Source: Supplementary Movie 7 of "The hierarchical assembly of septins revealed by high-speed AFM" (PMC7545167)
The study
The authors use HS-AFM to film purified budding yeast (Saccharomyces cerevisiae) septins, made in E. coli, on flat supports in buffer. The basic unit is a rod about 32 nm long, made of eight subunits (two each of Cdc11, Cdc12, Cdc3 and Cdc10). They vary salt, pH and protein concentration, and compare wild-type complexes with complexes in which one subunit lacks its C-terminal extension (CTE).

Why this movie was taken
It is one of two movies (6 and 7) cited for septin complexes whose Cdc11 lacks its CTE (Cdc11-ΔCTE), on mica. There are no cells and no fluorescent markers; false colour shows surface topography, normally with brighter meaning higher. Single panel, 12 frames, 300 by 300 pixels. No clock or scale bar is visible in the frames supplied. The movie's caption gives no details, so how it differs from Movie 6, its exact buffer, frame interval and scan size are not known.

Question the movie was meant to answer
How are septins lacking the Cdc11 CTE arranged on the surface, and what, if anything, changes over successive scans?

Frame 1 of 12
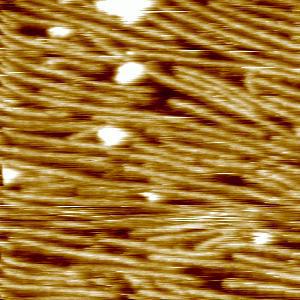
Septins are GTP-binding proteins that assemble into filaments, which in budding yeast form a scaffold under the plasma membrane at the bud neck. Eight subunits make a symmetric rod, with Cdc10 at its centre and Cdc11 at both ends, and rods polymerise when Cdc11 meets Cdc11. The C-terminal extensions project from the filament core; in other work, those of Cdc3 and Cdc12 help to pair filaments through coiled coils. Here Cdc11 lacks its extension, so the experiment tests whether septins can still join end to end and pack side by side without it, and how stable that arrangement is on mica.

The septins have already polymerised, so this scan does not capture the start of assembly. Long filaments cover most of the mica, aligned in one general direction but fanning apart and bending locally, so the Cdc11 extension is not needed for elongation or rough alignment here. The layer is incomplete: low gaps, probably bare mica, separate filaments, and several blunt ends border them, offering possible sites for growth or loss. I can't tell whether each ridge is a single filament or a pair. The tall lumps are probably protein aggregates. Streaks along scan lines could be loosely held protein or tip instability, so they are not yet evidence of filament movement.

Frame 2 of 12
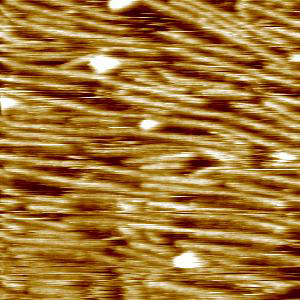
The septin layer largely holds together over this interval. Groups of neighbouring filaments keep their order, bends and spacing, and several gaps persist with them, including the elongated one beside a small aggregate. Most of the apparent change is the whole field shifting under the scan by about a quarter of its height, which carries filaments, gaps and most aggregates together and brings new area into view. It is not filaments sliding or turning over. That cohesion suggests end-to-end contacts and adhesion to mica can hold most filaments in place without the Cdc11 extension.

One local departure stands out. The aggregate near the curved filaments moves relative to its neighbours, leaving low ground behind it, and a gap beside those filaments looks wider. The aggregate was probably loosely attached and may have been pushed by the tip; filaments there could have bent aside or lost subunits, which one scan cannot separate. Streaking in the newly exposed area prevents judging filament exchange there.

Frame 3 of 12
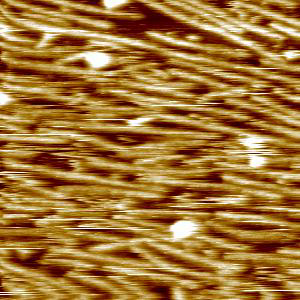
The septin layer now shows local rearrangement within a lattice that mostly stays put. Near the top, the gap beside the tall aggregate stands out as clean low ground. It is not new: frame 1 already had low ground there, and streaks crossed it in the previous scan. The low ground is now somewhat larger, and several filaments end bluntly at its edges, including one whose end was visible before, while the long filaments flanking it keep their course. A few subunits or short pieces have probably left; I can't exclude help from the tip. A second gap has opened to its left, crossed by a short oblique segment. The eye-shaped gap between curved filaments loses its clean outline as streaky segments cross it, but nearly as much low ground remains, so I can't call it closed.

The aggregate near those filaments shifts again relative to them and appears as two pieces, as if displaced mid-scan, which supports weak attachment. The larger upward displacement lower down, including the big aggregate, is mostly uneven drift during scanning. Long filaments therefore persist without the Cdc11 extension, while weakly held stretches can change.

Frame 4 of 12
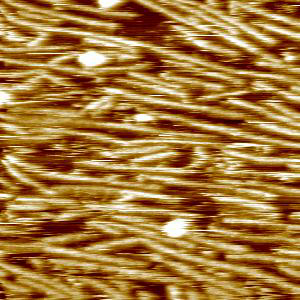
The septin layer is losing or rearranging weakly held pieces while its long filaments persist. At the top gap, one of the blunt-ended filaments has lost its near end: the stretch facing the gap is now low, streaky ground, and a short, bright stub remains farther along. The longer filament beneath it still follows the same path. Subunits may have come off the exposed end, or the end segment may have broken away, possibly with help from the tip. The largest new opening is at lower left, where streaky filament stretches have given way to a broad low patch.

The two-piece aggregate has gone from its place, which supports weak attachment. A small fragment has also left the elongated gap near mid-field, and a hole has cleared beside the upper aggregate. Short, oblique segments now stand out in and beside open areas. They may be broken or newly landed filaments that neighbours no longer hold in line, but this scan is sharper, so some may simply have been hidden by streaking. I therefore can't say whether the layer has a net loss of protein.

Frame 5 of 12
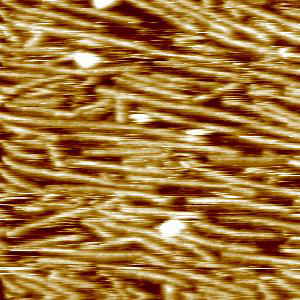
The septin layer is remodelling in its loosely packed areas, with gaps filling in one place and opening in another while many long filaments between them keep their course. At lower left, a long filament now rises obliquely along the upper edge of the low patch that opened in the previous scan, sloping against the main direction. It has probably landed or swung there after losing aligned neighbours. At mid-field, the hooked filament and the hole beside it are gone, and the two short oblique segments nearby have given way to pieces lying closer to the main direction. Just above and to the right, low ground has opened where filament segments lay, next to a new tall lump. That lump may be displaced protein piled up there, but I can't trace it.

Short segments now stand almost across the main direction, one beside the small mid-field aggregate and another at the edge of the left-hand gap, where the ground was streaky. They are probably mobile fragments that have landed or turned and stuck to mica. Two earlier oblique segments persist, so such pieces can stay bound without aligned neighbours. Protein therefore seems to be both lost and regained locally, though tip-driven redistribution could look the same.

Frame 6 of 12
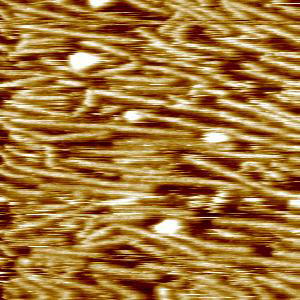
The septin layer rearranges more widely in this interval, and some longer stretches change too. Below the top gap, the long filament that had kept its course can no longer be followed as one line. Its left part persists, but farther along, oblique pieces lie across its former path and the gap has partly filled. It has probably broken or been displaced there, so even long filaments are not permanently held. Two filament stretches now converge into a V beside the upper aggregate.

The upright segment beside the small mid-field aggregate has gone, and a similar one stands farther left. It may have moved or been replaced, whereas the one at the left-hand gap stays bound. The newer tall lump has moved into the low ground beside it, against the slight field drift, so it is loosely attached. Low ground has also opened beneath a newly distinct arched filament and beside the large lower aggregate. Together these changes fit redistribution of weakly held protein, with detachment, rebinding and tip pushing all possible.

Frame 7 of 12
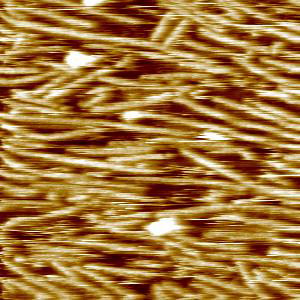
The septin layer keeps changing, with filament stretches changing direction as well as short pieces coming and going. A continuous filament again runs below the top gap, so the break suggested in frame 6 has rejoined, another filament has taken the place, or the line was only obscured. Beside the gap, two short, parallel segments now stand across the main direction, and much of the neighbouring hole has filled.

Under the upper aggregate, the V has broken up, leaving broad low ground beside the aggregate. A filament stretch that sloped down toward the right now slopes up to meet its neighbour at a kink, so it has probably swung about that point or been replaced. Both upright segments have gone, including the one that had seemed firmly bound, and the arched filament is lost. A long filament now crosses former low ground above the large aggregate. Directions are now clearly more mixed than in the first scans, measured over the same patch of the layer.

A straight oblique filament at mid-right, already distinct in the previous scan, persists while protein beside it disappears. Binding is therefore uneven and partly reversible, consistent with detachment, rebinding and perhaps end-joining, though tip pushing remains possible.

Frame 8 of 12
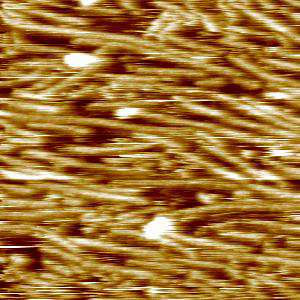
The septin layer keeps exchanging filament stretches, and in places new ones line up with those already there. At mid-right, the straight oblique filament that had stood beside low ground now has at least one long neighbour running parallel to it across that ground. Protein has probably landed or swung in alongside, so parallel packing can re-form without the Cdc11 extension. Visible space between the two suggests crowding or mica could align them without tight pairing.

Beside the upper aggregate, filament stretches and streaks now cross the gap, but most of its low ground remains; the kinked junction and oblique pieces below it are no longer distinct. Further down, the filament branch that joined a long neighbour is now a short stretch with a blunt end facing low ground. That could be breakage, end loss or a loose end that the scan fails to trace, while the neighbour persists. Low ground has also opened at lower left.

The tall lump above the oblique filament has gone, and another has appeared farther right, possibly the same one displaced. Tip pushing therefore remains plausible, and gains and losses still coexist without a clear net trend.

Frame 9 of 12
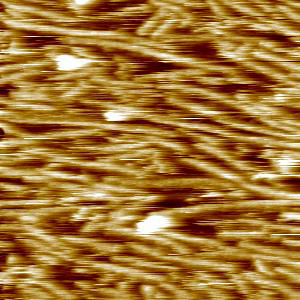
The septin layer closes one gap and opens others, so protein is still being redistributed rather than the layer settling. Between the upper and small mid-field aggregates and in the broad low ground below, filament stretches now fill much of the space. One rises from the left to meet a neighbour, enclosing a narrow, lens-shaped gap, much as the branch there did in frame 7. Either a stretch has rebound at the same place or a loose branch has become traceable again. Such bending and convergence fits flexible filaments held at scattered contacts, but new binding and sideways movement would look alike.

To the right of the upper aggregate, a filament stretch has gone, leaving low ground beneath a long oblique filament that persists. A second gap has opened on its other side, so this filament now lies exposed, with few close neighbours. New low ground also appears at lower left, while the gap above the large aggregate shrinks.

The parallel pair at mid-right survives, and its lower member runs smoothly into a filament farther right. It already did so in frames 6 and 7, so this is not evidence of fresh end-joining; streaking hid the junction in frame 8. The two short crosswise segments near the top also persist, so misaligned pieces can stay bound for several scans.

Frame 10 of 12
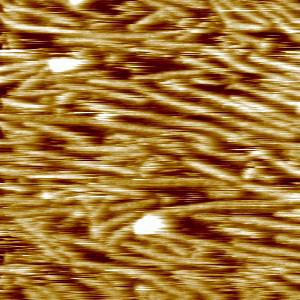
The septin layer loses some long stretches in this interval, while others align locally. To the right of the upper aggregate, the oblique filament left exposed between two gaps no longer crosses the low ground. A flatter filament lies above and a short oblique piece beyond, so it has probably broken or swung aside, as a filament without close neighbours might. At mid-right, the lower member of the parallel pair persists, but the upper is reduced to a curved stub beside wider low ground. Their alignment was therefore not lasting, which fits weak side-by-side contact.

Left of the large aggregate, where lumpy pieces lay, two or three curved stretches now run side by side across the main direction. They may have landed, or been bent and gathered against the aggregate, possibly by the tip. The lens-shaped gap has gone, but part of the mid-field ground that had just filled is low again, so protein there stayed traceable for only one scan. Only one of the crosswise segments near the top remains distinct. Farther right, oblique filaments look more regularly spaced, though this sharper scan may simply resolve them better. Long filaments and local alignment are still present without the Cdc11 extension, but neither is fixed.

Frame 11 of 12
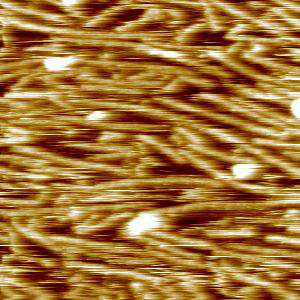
The septin layer rebuilds around mid-right, where an oblique array replaces flatter and streaky protein. The surviving member of the former pair now belongs to a longer line reaching up and left, with wider low ground beneath it. This line looks like two slightly offset segments touching, so it could be a join in progress, overlap, or a neighbour that swung in; true elongation isn't established. The upper member's curved stub has given way to oblique stretches running roughly parallel, with visible spaces between them. Side-by-side order can therefore re-form after loss without the Cdc11 extension, probably through weak contacts, crowding or mica.

Filament stretches also refill much of the low ground right of the upper aggregate, with a small bent piece at its edge. Near the top, other gaps open or sharpen, and the curved group left of the large aggregate flattens and loses a distinct member. The long arched filaments around that aggregate persist. A lump beside the array has grown taller, so protein piling up there, perhaps pushed by the tip, may have helped rearrange it.

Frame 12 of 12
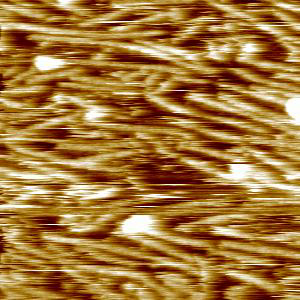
The septin layer loses a long filament that had looked secure. The upper of the two arches above the large aggregate has largely given way to low, streaky ground, while the lower arch can still be followed, faintly. The upper one may have detached, broken or become too mobile to trace, and the tip could have helped. Just above, the two offset segments have parted company: the lower one still reaches the tall lump, but the upper one is no longer distinct. Their contact was therefore probably overlap or a weak join.

Protein also appears elsewhere. A filament stretch now crosses the low ground right of the large aggregate, and an oblique one rises toward the small mid-field aggregate. A sharp hook forms above the oblique array. Both its arms lie where separate pieces lay in the previous scan, the small bent piece and the end of a filament below it, so two ends have probably come together; one sharply bent filament is less likely. The array itself mostly holds.

Over the movie, septins without the Cdc11 extension form long, roughly aligned filaments whose positions and neighbours keep changing, without settling or clear net loss. Their directions become more mixed than at the start. Without a wild-type scan here, that mobility can't be attributed to the missing extension.

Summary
Septin rods join end to end through Cdc11 into filaments, which adhere to mica and pack beside one another. Here, Cdc11 lacks its C-terminal extension. Frame 1 already shows a dense, incomplete layer of long, roughly aligned filaments, so assembly itself was not captured. Through frame 2, most of the layer holds together, and the large field shift is drift. In frames 3–6, gaps open and fill, a blunt end retreats, and short oblique or crosswise segments appear; the change from frame 5 to 6 is the widest after frame 3. In frames 7–9, longer stretches change direction, and a parallel pair forms at mid-right. It breaks up in frame 10, and an oblique array replaces it in frame 11. By frame 12, a long arch is largely lost while a neighbouring arch persists and other stretches appear. Filaments therefore remain abundant while their positions and neighbours change, at a similar pace to the end. Detachment, rebinding, bending and breakage could all contribute, but so could pushing by the tip, which can break even strong protein bonds in other HS-AFM work (PMC7496922). The frame interval is unknown, so no rates can be given.

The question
The movie answers partly. Septins without the Cdc11 extension lie on mica as a crowded layer of long filaments that share a general direction, bend, and leave gaps (frames 1 and 2). The extension is therefore not required to make long filaments or for local side-by-side alignment here. Over successive scans, filaments are locally lost, gained and reoriented (frames 3–12), most clearly in the crosswise segments of frame 7, the parallel pair of frames 8–10 and the lost arch in frame 12. There is no clear net loss: low ground makes up roughly a tenth of the shared area from frame 3 onward, with no trend. The movie cannot show whether the missing extension causes this mobility, whether ridges are single or paired filaments, or how much the tip contributes.

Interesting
1. Filament directions become more mixed. Within one patch of the layer followed through drift, stretches lying more than 25° off the mean direction rise from about 1–3% in frames 1–3 to about 5–9% in frames 6–12, with peaks at frames 7 and 11. A similar rise occurs in Movie 6 of the same mutant. The layer may lose alignment as contacts fail, or scanning may disturb it. I have good confidence in the rise but little in its cause. Varying tip force and imaging a neighbouring, unscanned region would test this.

2. Two short crosswise segments stay side by side near the top in frames 7–9, and one remains in frame 10. They could be held together by Cdc3 and Cdc12 extensions, or simply be stuck separately to mica. The persistence is fairly clear, but the coupling is a guess. Removing those extensions and measuring the spacing and lifetimes of pairs would distinguish these.

3. A sharp hook appears in frame 12. Its two arms match pieces that lay apart in frame 11, so it is probably two ends meeting rather than one tightly bent filament. Whether the ends have joined is unknown. Faster, higher-resolution scans at low force could resolve the rods and show whether the line is continuous.

